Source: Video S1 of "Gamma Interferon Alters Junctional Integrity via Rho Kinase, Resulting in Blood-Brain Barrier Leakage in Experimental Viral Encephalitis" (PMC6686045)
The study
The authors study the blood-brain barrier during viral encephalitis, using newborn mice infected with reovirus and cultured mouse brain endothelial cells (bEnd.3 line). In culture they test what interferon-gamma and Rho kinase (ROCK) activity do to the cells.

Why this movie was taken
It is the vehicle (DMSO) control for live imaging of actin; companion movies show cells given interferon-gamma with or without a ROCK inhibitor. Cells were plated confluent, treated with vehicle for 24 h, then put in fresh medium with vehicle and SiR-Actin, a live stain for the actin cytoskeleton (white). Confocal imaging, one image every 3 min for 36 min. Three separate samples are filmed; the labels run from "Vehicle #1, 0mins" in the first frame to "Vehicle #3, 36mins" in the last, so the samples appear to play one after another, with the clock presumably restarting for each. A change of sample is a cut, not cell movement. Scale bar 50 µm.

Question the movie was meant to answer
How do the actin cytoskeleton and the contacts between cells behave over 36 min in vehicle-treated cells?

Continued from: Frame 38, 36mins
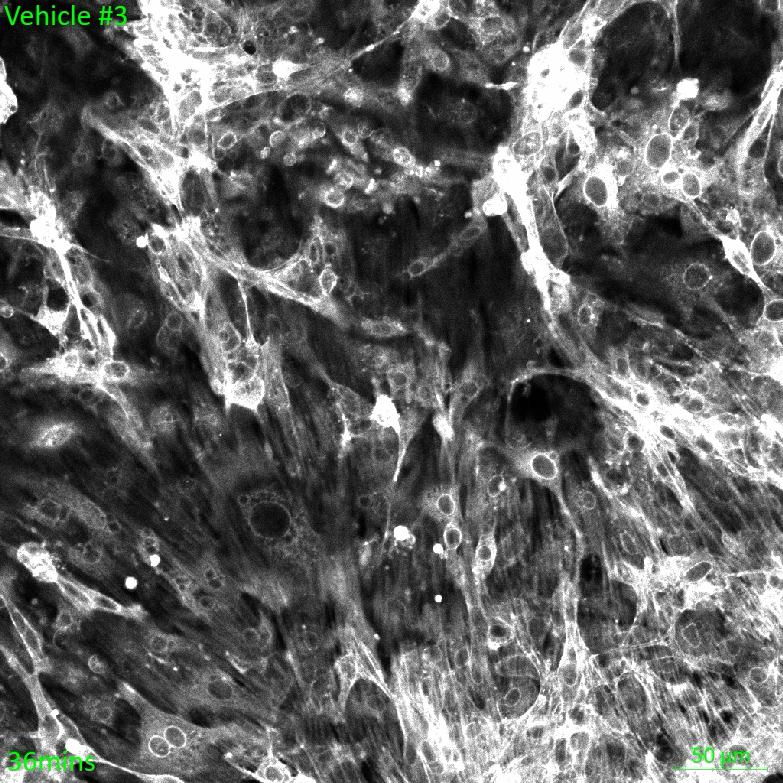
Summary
Brain endothelial cells keep their sheet together by balancing actomyosin tension against adhesion to neighbours and substrate. These vehicle-treated bEnd.3 cells carry stress fibres and actin-rich cables from each sample's 0 min, without added interferon-gamma. Most flat cells hold position, but scattered cells contract: thin, weakly stained cells draw in to compact, actin-rich bodies within about 6-15 min (sample 1 by 15 and 24 min, sample 2 by 15 and 18 min, probably sample 3 by 12 min). In sample 1 the nodes where streams meet also densify, from about the field's median SiR-Actin to twice it by 30 min, then stop. In sample 2 a gap beneath the cable widens by about a fifth by 15 min, and cells at one edge lose contact and recoil from 21 min, reaching a hold by about 30 min. In sample 3 an arched cable keeps its anchors throughout while a cluster near it compacts. Adhesion thus probably contains tension at most sites. SiR-Actin rises to 15 min, fitting dye uptake, then falls in near-uniform steps around 18 and 27-30 min and does not climb back. The later step reaches the samples one after another, starting mid-scan in sample 2, so it comes from imaging settings. Less distinct stress fibres in samples 1 and 3 could reflect focus or real disassembly.

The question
Partly answered. Over 36 min most cells keep their neighbours, cables and the layout of their fibres, while single cells and clusters compact. Visible separation is not absent: sample 2 shows one widening gap and one wide break, open at 36 min, but no spread across the sheet. Contacts therefore look mostly stable, not static. In the companion interferon-gamma movie the actin pattern changes far more (correlation between 6 and 36 min 0.30-0.39, against 0.86-0.92 here), and in its first sample smooth-edged openings appear and widen at many places, unlike anything here. With the ROCK inhibitor added the value is intermediate (0.41-0.59). Different focal planes and finer fibres may exaggerate these differences, so the comparison supports extra contractility without measuring it. SiR-Actin does not mark junction proteins, and overlapping cells hide gaps, so sealing cannot be judged; shifting signal prevents measuring actin loss or gain.

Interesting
1. Why do single cells contract in a control? They may be weakly attached cells lying on or between flat ones, dying cells, or cells responding to fresh medium or to the dye: SiR-Actin is jasplakinolide-derived, and such probes stabilise F-actin and can alter its dynamics [PMC12684325]. The compaction of isolated cells is fairly certain, since neighbours do not change; for the dense nodes, focus drift may add to it. Z-stacks with a membrane label and a death marker, at several dye doses and with blebbistatin, would separate these causes.

2. The break in sample 2 stops between fixed corners, with a concave, actin-rich rim. Adhesions there may take up the load, or tension may simply be spent. I am confident of the opening, less of the mechanism, because cells outside the field may have pulled. Laser-cutting the rim while imaging paxillin and traction forces would help.

3. Nuclei vary widely: some are roughly twice the usual diameter, and one flat cell in sample 3 appears binucleate from 0 to 36 min. Polyploidy or failed cytokinesis is possible in this immortalised line, though spreading also enlarges nuclei. The size range is clear, ploidy unknown. DNA-content measurement plus VE-cadherin staining would test this and whether such cells form weaker contacts.

